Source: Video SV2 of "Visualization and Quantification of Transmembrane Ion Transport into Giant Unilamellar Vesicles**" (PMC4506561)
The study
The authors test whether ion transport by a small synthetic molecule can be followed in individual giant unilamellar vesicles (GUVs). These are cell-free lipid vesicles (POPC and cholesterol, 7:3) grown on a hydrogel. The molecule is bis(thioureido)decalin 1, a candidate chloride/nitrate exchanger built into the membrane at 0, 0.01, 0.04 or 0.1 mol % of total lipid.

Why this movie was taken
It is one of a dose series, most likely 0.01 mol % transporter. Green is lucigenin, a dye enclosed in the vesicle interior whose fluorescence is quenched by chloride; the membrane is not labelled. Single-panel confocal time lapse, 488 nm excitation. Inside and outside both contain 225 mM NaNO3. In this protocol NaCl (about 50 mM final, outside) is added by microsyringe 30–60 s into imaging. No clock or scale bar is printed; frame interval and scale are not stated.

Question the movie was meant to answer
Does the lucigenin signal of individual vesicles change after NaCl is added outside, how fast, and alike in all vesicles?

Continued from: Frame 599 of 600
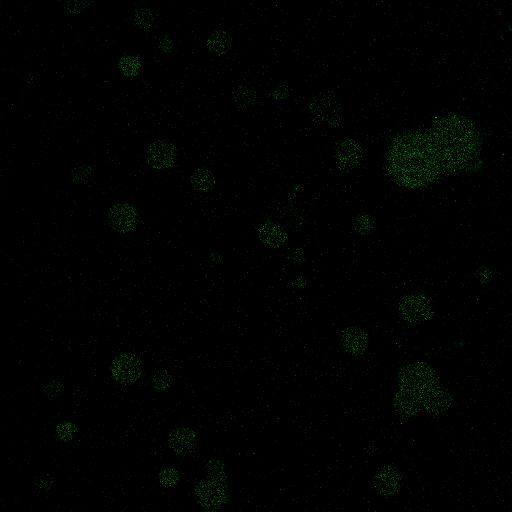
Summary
Each vesicle is a lipid membrane enclosing nitrate solution and lucigenin. If the decalin exchanges external chloride for internal nitrate, chloride should quench the dye while it stays inside.

Lumens hold a flat, unquenched baseline until about frame 20. Between frames 17 and 24 the vesicles shift and small ones fade and return, through a jolt and a focus change that probably came with the salt injection; the large pair stays displaced. From about frame 25 isolated vesicles shrink, reaching about 86% of their diameter by frames 50–70, as expected when salt outside draws water out. Dimming starts almost at the same time. The total signal is down 10% by frame 30 and halved by frame 74. The typical lumen keeps 43% of its brightness at frame 105, 21% at frame 255 and 14% at the end. One pale vesicle loses its remaining signal between about frames 385 and 435; nearly all others persist. Seconds can't be given because the frame interval is unknown.

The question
Largely answered for this movie. Lucigenin signal falls in nearly all vesicles, from about 5 frames after the jolt, fastest at first and slowing to a near standstill after frame 480. Bleaching can't be the main cause: the same illumination cost no measurable signal beforehand, and vesicles lose different fractions. It may add to the slow tail.

They do not respond alike. Smaller vesicles mostly dim faster, as expected for exchange through the membrane, and the large pair lags. Three small round vesicles and one knob are far slower than their size predicts.

No frame shows salt arriving, but jolt, shrinkage and dimming together place it near frames 17–25. Companion movies support a role for transporter. In one, probably without transporter, vesicles also shrink, but most keep their brightness for 120 frames after the disturbance while a few dim by about a third to 60%. In two others, probably with more transporter, most vesicles fall below 10%. Those doses are inferred, and some entry or leakage evidently occurs without transporter.

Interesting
1. Three small round vesicles keep about 75–85% of their signal at frame 105, against 25–55% for most others, from similar starting brightness. Extra bilayers would slow exchange, and in companion movies with a labelled membrane, vesicles with strong membrane signal keep more dye signal. I am moderately sure. A membrane dye here, with each vesicle's fractional loss compared, would test it.

2. Vesicles shrink more than the 6% in diameter expected from 50 mM NaCl, about 14%, then recover to 93%. Local salt may first exceed its final value and then mix, or salt may slowly enter; I am unsure. A membrane-impermeant, chloride-insensitive dye injected with the salt would follow its local concentration.

3. Adhering vesicles keep separate signals: the dim vesicle and its bright neighbour never even out, and the cornered vesicle's knob outshines its body from about frame 51 to the end. Contact probably leaves both bilayers intact; I am fairly sure for the first pair, less so for the knob. Bleaching one partner and watching for dye recovery would test it.

4. The rear large lobe develops a dark spot by about frame 51, strongest near frame 105, which fades in place and is lost by about frame 331. It could be an inward fold formed as water left, as seen in other deflated giant vesicles (PMC10859933), or an inner vesicle moving through focus. Membrane-labelled z-stacks during salt addition, beside an isosmotic chloride addition, could separate these.

